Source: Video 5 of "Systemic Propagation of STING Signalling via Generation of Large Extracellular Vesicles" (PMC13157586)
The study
The authors use a Drosophila larval tumour model, clones of eye-antennal disc cells that express oncogenic RasV12 and lack the polarity gene scribble (RasV12, scrib-/-), to study large extracellular vesicles and the role of the cGAS-STING pathway, a response to cytosolic DNA.

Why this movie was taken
It is the RasV12, scrib-/- reference without Sting knockdown, filmed for comparison with companion movies in which Sting is knocked down by RNAi in the same kind of clone. The eye disc was dissected from a third-instar larva and imaged live in culture medium on a confocal microscope. Clone cells carry GFP (green); cells outside the clone are not labelled. Single panel; each frame is a projection of a 10 µm stack. The printed clock runs from 0 to about 21 min 55 s over 22 frames, so about 63 s apart. Scale bar 5 µm. The caption does not give the larval age.

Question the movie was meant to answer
How do the GFP-labelled clone and its border behave over about 22 min, and does any GFP-positive material appear outside the tissue?

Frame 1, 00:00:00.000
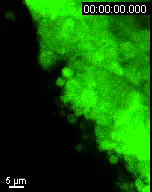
The eye disc is a larval epithelium that normally grows as an ordered sheet, with Scribble helping to maintain the basolateral domain and cell junctions. In these clones Scribble is lost while RasV12 drives growth and survival signalling. In other work this pairing turns the JNK response to polarity loss from tumour-suppressing to tumour-promoting, with altered actin and invasive overgrowth (PMC8396170). Where the actomyosin cortex under the membrane weakens or contracts, a cell can bleb, and a bleb that pinches off becomes a large extracellular vesicle carrying cytoplasm. The study asks how STING, which responds to cytosolic DNA, bears on such vesicles; this movie is the reference with Sting intact.

The clone already has an irregular, knobbly free border. GFP-filled round bodies about 3 µm across, much smaller than whole cells, sit against it singly and in clusters, and a broader lobe of about 5 µm bulges on the far side of a notch. A few dimmer bodies lie clear of the labelled clone before filming begins. They were probably shed earlier, though dissection damage or dying cells could also produce them; unlabelled disc cells would look as dark as medium, so being clear of the clone need not mean being outside the tissue. The bodies at the border could be blebs still joined to their cells or vesicles resting there; a single projection cannot tell. GFP intensity varies within the mass, reflecting tissue thickness as well as expression.

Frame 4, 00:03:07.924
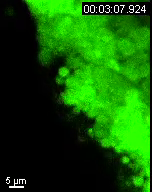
The clone's free margin is turning over locally within a minute or two, while the tissue behind it holds its overall shape. That pace suits blebbing: in other cells, cytoplasm inflates poorly anchored membrane in 10 to 30 seconds and a rebuilt actomyosin cortex retracts it over 1 to 2 minutes (PMC4632591). A small GFP-positive body just under 2 µm across appears against the border by the last frame, close to where a fainter one lay off it a minute before. Farther along, one round body fades and is lost by two minutes, and another appears nearby a minute later; at this sampling they could be one body moving or two different ones.

The paired bodies in the notch persist throughout. The larger moves about 1 µm, no farther than the drifting tissue, although a clearer dark gap opens behind it, so its link to the clone is thin, out of view or gone. The 5 µm lobe across the notch has lost over a quarter of its GFP signal while the nearby clone has not dimmed; it may be leaving the 10 µm stack, or its cell may be leaking. Most dim bodies near the border have gone, as loose vesicles would, but the most distant one stays, so not every outlying body is free. No pinching-off is caught.

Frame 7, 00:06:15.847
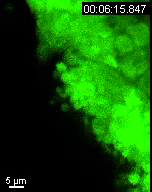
The dim lobe of the clone gives the best candidate so far for a vesicle coming free. The small bright bud that touched it at 03:07 is followed at 04:10 by a body just under 2 µm across, with a dark gap of nearly 3 µm between it and the lobe. A bleb could have pinched off and moved out within that minute, but a fainter body already lay there at 02:05, so a loose vesicle may only have touched and left. By 05:13 a dimmer, longer patch lies beside the lobe, and it is faint by 06:15.

The bodies elsewhere differ in how firmly they are held. The larger notch body and its dimmer partner move with the tissue, which drifts by nearly 2 µm; the larger now abuts a knob of the clone, so a tether or adhesion probably holds it, though the abutment does not show that it is still joined. By contrast, a dim body of about 2 µm, clear of the border at 04:10, moves 2 to 3 µm between frames, faster than the tissue, and dims, as a free vesicle would if flow or Brownian motion carried it sideways and in depth. A neighbour nearer the clone barely moves relative to the tissue.

The lobe across the notch keeps dimming. The margin near the lower pair's site again loses one body and shows another.

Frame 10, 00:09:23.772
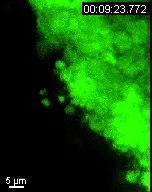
The middle stretch of the clone's margin now has more GFP-filled bodies lying clear of it, which fits ongoing release of cytoplasm-containing vesicles, though no connection is seen breaking. A body of about 2 µm, first distinct at 08:21, sits across a dark gap that reaches roughly 2 µm; it may be one of the bodies that touched the border a minute earlier, or a vesicle entering the stack. Two others reach about 8 µm from the clone. The outermost body at 07:18 probably moved there, covering over 3 µm in one frame, too fast for tissue drift but within reach of either flow or Brownian motion for a body this small.

A dimmer 3 µm body shifts back and forth by about 2 µm but stays near the margin, so it may be loosely held. The notch body still follows the tissue, supporting attachment. Farther along, a bright bud stands out at 07:18 and 08:21, then merges into a smoother edge by 09:23, without a detached body beside it. That suits a retracting bleb better than shedding, although a change in focus could contribute. The lobe across the notch is now less than a third as bright as at the start.

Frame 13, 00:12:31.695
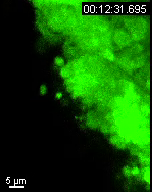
The clone's margin keeps making and losing small bulges within a minute, as expected of blebbing, while only some outlying GFP-positive bodies move freely. Beside a dim lobe of the clone, a faint spot at 10:26 is followed at 11:29 by a bright body of about 2 µm with a fainter extension running along the lobe, possibly a neck. By 12:31 only specks remain, so the body has retracted, broken away or left the stack. Farther along, where a bud merged into the edge at 09:23, another stands at 10:26 within about 1.5 µm of the first and is gone a minute later, as a patch of weak cortex that blebs repeatedly would look.

The two outermost bodies draw close together, then only one is clear; if it is the same body, it travels about 4 µm in the last minute, by flow or Brownian motion. The small bright body nearer the margin keeps its place relative to the tissue to within half a micrometre over three minutes, where free diffusion would have carried it well away, so despite its dark gap it is probably held by an unseen tether or matrix. Its dim neighbour fades nearly in place, through leakage, lysis or loss of focus.

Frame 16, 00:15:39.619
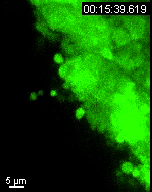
The clone keeps presenting new GFP-filled bodies at its margin. Beside the dim lobe, within a few micrometres of the earlier transient bodies, a bright oval one about 3 by 4 µm is present at 15:39 but absent a minute before. That recurrence suggests a patch of weakly anchored membrane that blebs repeatedly, though a vesicle entering the stack would look the same. Next to the notch body, the knob stays rounded and joined to the clone throughout, slower to retract than the other buds. In the lower pair, the outer body has been beside the clone since the first minutes; it swells from about 3 to 4 µm by 14:36 and is smaller again at 15:39, much as it had been at 07:18, so the change is reversible, in volume or focus. A bright body near the edge of the field appears at 13:34 only.

The outermost body looks elongated, then three bodies lie there and finally two, so it may be a loose cluster, or fragmenting. They step only about 1 to 3 µm a minute, whereas a free 2 µm vesicle in water should wander about 8 µm, so even these may be hindered by matrix or a surface. The small bright body moves only about 1 µm outward relative to the tissue over three minutes, so it is probably restrained, but by something yielding.

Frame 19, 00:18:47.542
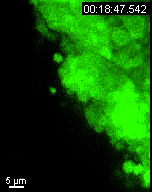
The clone's blebbing looks largely reversible here, with bulges disappearing without leaving obvious vesicles behind. Beside the dim lobe, the oval body turns its long axis toward the clone by 16:42, its outer end bright and a dimmer end reaching the lobe, as a bleb on a neck might look. By 17:44 it is gone and no detached body lies nearby. Retraction by a rebuilt actomyosin cortex fits, but release out of the stack within that minute would look the same, as would a loose vesicle tumbling against the surface.

The rounded knob next to the notch body, which stood for about four minutes, starts merging into a smoother edge by 16:42. The outermost bodies are gone by then, carried off or out of the stack. The small bright body wanders by only 1 to 2 µm and dims, then brightens, so it is probably held loosely and moving in depth, not leaking GFP. The notch body and the lower pair persist. Across the notch, the lobe that was bright at the start has nearly vanished, while a dark cleft now sets off a strip at the clone's edge; a slow shift of the tissue through the stack could do both, so slow fading alone is weak evidence of leakage.

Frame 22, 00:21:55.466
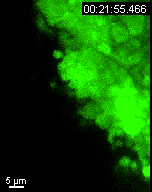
The clone ends the film still blebbing at its margin and still holding GFP-positive bodies beside it, but no release is caught outright. The notch body tracks the tissue to the last frame, its size and brightness nearly unchanged, which strengthens the case for a tether or adhesion. The lower pair is less secure: by 20:52 both bodies are dimmer, the inner one looks smaller, and a dark gap separates them from the clone's bright edge. They end about 1 µm farther from that edge, so a link may be stretching or already broken. They lose roughly a third of their signal in three minutes while nearby unsaturated parts of the clone lose under a tenth, so bleaching alone does not explain the dimming; movement in depth is likely, GFP leakage possible.

The small bright body gives way at 19:50 to a faint one 2 to 3 µm off, but at 21:55 a faint body sits within 1 µm of the bright one's place on the tissue. One body swinging in and out of focus on a loose tether would do this, though two bodies could. Beside the dim lobe, a faint 2 µm body nears the margin from 19:50 and lies against it at 21:55, so the lobe seems to reach farther out. A neighbouring knob and several bulges above the lower pair round up, consistent with renewed blebbing. Another body appears clear of the margin, at the edge of the field, at 20:52 only, probably a free vesicle crossing the stack.

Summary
RasV12 drives growth while loss of Scribble disturbs epithelial polarity. Other work links the pairing to a remodelled actin cytoskeleton (PMC8396170), and poorly anchored membrane can bleb; a bleb that pinches off becomes a large vesicle carrying cytoplasm. Here the clone stays one mass, drifting about 7 µm, while its margin changes within a minute or two. GFP-filled bodies of 2–4 µm already lie at and beyond the border at 00:00. A bud touching the dim lobe at 03:07 is followed at 04:10 by a body across a 3 µm gap, the best candidate for release. Another bud merges into the edge between 08:21 and 09:23, suggesting retraction, and one returns near the same place at 10:26. From 09:23 to 15:39 several bodies lie well clear of the middle margin. Bright bodies appear beside the dim lobe at 11:29 and 15:39 and are soon gone. The notch body follows the tissue to 21:55, while the lower pair dims and separates slightly late on. A lobe across the notch fades steadily almost to nothing, probably by leaving the stack, though its cell could be leaking.

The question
The movie answers this partly. The clone holds together with a restless, probably blebbing border, and GFP-positive bodies lie clearly beyond it at 00:00, 12:31 and 15:39, with fainter ones at 06:15 and 21:55. They are outside the labelled clone; because unlabelled disc cells would also look dark, being outside the tissue is likely only for the outermost. No frame catches a connection breaking, so release during filming is inferred. One-minute sampling, a 10 µm projection and probable slow drift in depth let vesicles enter or leave unseen. This movie alone cannot show what STING contributes. In three companion Sting-knockdown clones the margin is smoother, shifting about 0.15 µm between frames against 0.45 µm here, with no detached bodies evident in the frames viewed. That fits fewer blebs, but they are single clones at different brightness.

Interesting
The margin beside the dim lobe has a bud or body at 03:07–04:10, 11:29 and 15:39, and the stretch near the lower pair gains and loses buds several times before 11:29. Locally weak cortex that blebs repeatedly would do this. Confidence is low to moderate, since passing vesicles could do the same. Faster volumetric imaging with membrane and myosin reporters would test it.

The notch body stays within about 1 µm of its place on the moving clone for 22 minutes, and the small bright body within about 2 to 3 µm from 08:21 to 18:47. A free 2 µm vesicle in water should diffuse about 8 µm in one minute, so both are restrained, by a membrane neck, adhesion or matrix. I am fairly sure of the restraint, not of its cause. A membrane marker, photobleaching to test for GFP exchange with the clone, and gentle flow could separate these.

The lower pair's outer body varies between about 3 and 4 µm through the film, and both bodies dim by 20:52. Reversible swelling with late leakage is possible, but depth changes could explain both, so confidence is low. A membrane-impermeant dye and full z-stacks would help; a caspase reporter alone would not, since these tumour cells can activate caspases without dying (PMC8396170).

